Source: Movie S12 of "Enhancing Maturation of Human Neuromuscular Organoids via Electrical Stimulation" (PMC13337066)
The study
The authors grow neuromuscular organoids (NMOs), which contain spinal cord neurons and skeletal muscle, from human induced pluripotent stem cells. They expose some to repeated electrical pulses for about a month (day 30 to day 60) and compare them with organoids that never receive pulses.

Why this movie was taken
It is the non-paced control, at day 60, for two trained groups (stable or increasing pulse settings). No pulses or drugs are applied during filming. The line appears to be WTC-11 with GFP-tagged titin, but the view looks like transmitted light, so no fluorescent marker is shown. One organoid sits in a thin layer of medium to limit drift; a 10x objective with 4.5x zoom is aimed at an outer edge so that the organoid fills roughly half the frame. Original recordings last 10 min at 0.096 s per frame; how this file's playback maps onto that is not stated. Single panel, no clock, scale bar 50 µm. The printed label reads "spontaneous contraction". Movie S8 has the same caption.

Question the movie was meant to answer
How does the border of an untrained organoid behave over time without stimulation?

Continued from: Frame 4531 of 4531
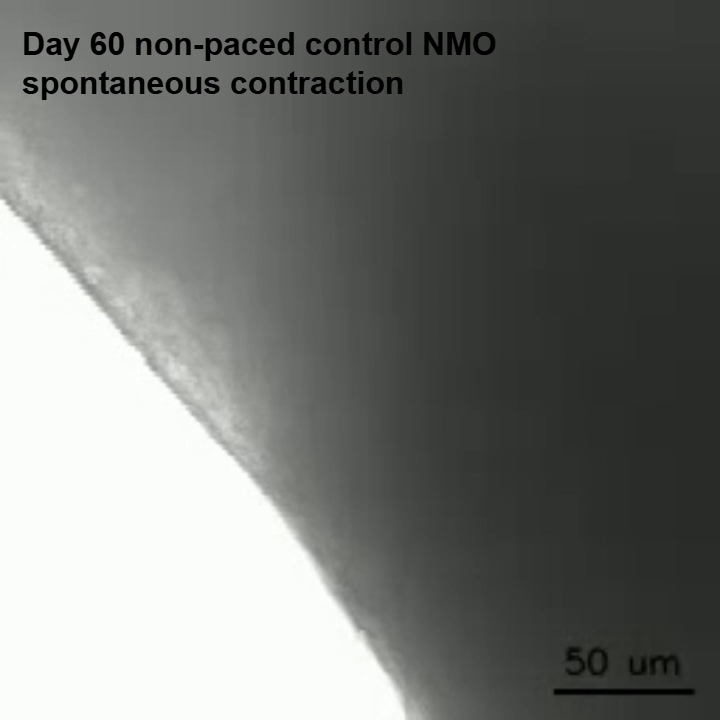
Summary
Spinal neurons and skeletal muscle fibres share this organoid. Normally motor neuron acetylcholine release depolarises fibres, and calcium then drives shortening; immature fibres can also fire by themselves. The outline shows only the mechanical result.

The border slid about 45 µm into the medium over 4,531 frames, covering about 20 µm by frame 1301 and slowing later. Landmarks travelled together, so this is probably passive sliding or rolling. Three abrupt inward pulls interrupted it (frames 1301–1311, 2411–2421 and 3471–3481), probably contractions. Each was complete within about ten frames, moved the lower border 1.5–2 µm and the upper edge 0.6–0.8 µm, and was recovered within about 50–80 frames.

Followed every eight frames throughout, the edge shows no other pull of this kind, so three is the count of events this size; only twitches that were very small or over within a few frames could be missing. The spacings, about 1,100 and 1,060 frames, are therefore real, but two intervals do not prove a rhythm. At 0.096 s per frame they would be about 105 s; if these frames span the full 10 min, about 145 s. The playback mapping is unstated. The last frames show a 0.3–0.4 µm inward step of the lower border that could be a cut-off fourth pull or chance.

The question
Largely answered for this edge. Without stimulation, the untrained organoid's border drifts slowly outward and is interrupted three times by small, abrupt, fully recovered retractions, probably contractile. Comparing frames 1 and 4531 shows the drift; the pairs 1301/1311, 2411/2421 and 3471/3481 show the pulls. The outline does not show whether motor neurons or the fibres themselves started them, and a tilt caused by hidden muscle remains possible. In other NMOs curare blocked the contractions (PMC8782584), which makes neuronal drive plausible here but does not test it.

In Movies S13 and S14, the trained organoids' borders jitter almost throughout, and the stable-setting one makes a single very large contraction of tens of micrometres. The other untrained organoid (Movie S8) has two large, isolated pulls but also some smaller unrest early on. This fits more frequent movement after training, but with one or two organoids per group it cannot establish what training changes.

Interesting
First, the pulls shared a pattern: retraction was greatest at the lower border and faded smoothly along the edge, and the notch moved toward the bright rim patch. One fibre group, near or beyond the lower end of the view, may be recruited repeatedly. Confidence is moderate, because a tilt would also give a gradient. Filming the whole outline with strain mapping, followed by titin and acetylcholine receptor imaging, could locate it; blocking acetylcholine receptors would test neuronal drive.

Second, the pulls were nearly evenly spaced. A slow spinal network rhythm could do this: NMOs in other work form networks resembling central pattern generators (PMC8782584). Slow recovery of fibre excitability, or chance, could too. Confidence is low. A recording several times longer, with calcium imaging of neurons and fibres, would show whether neurons fire first and whether the interval holds.

Third, the slide slowed, moved partly along the margin, and left a broader translucent rim in view. The borders in Movies S8, S13 and S14 also creep outward and slow, whether trained or not, so rolling or settling in the thin medium is likeliest, though slow loss of muscle tone could contribute. Confidence in passive movement is moderate. Filming with fixed beads, before and after blocking myosin, would test it.

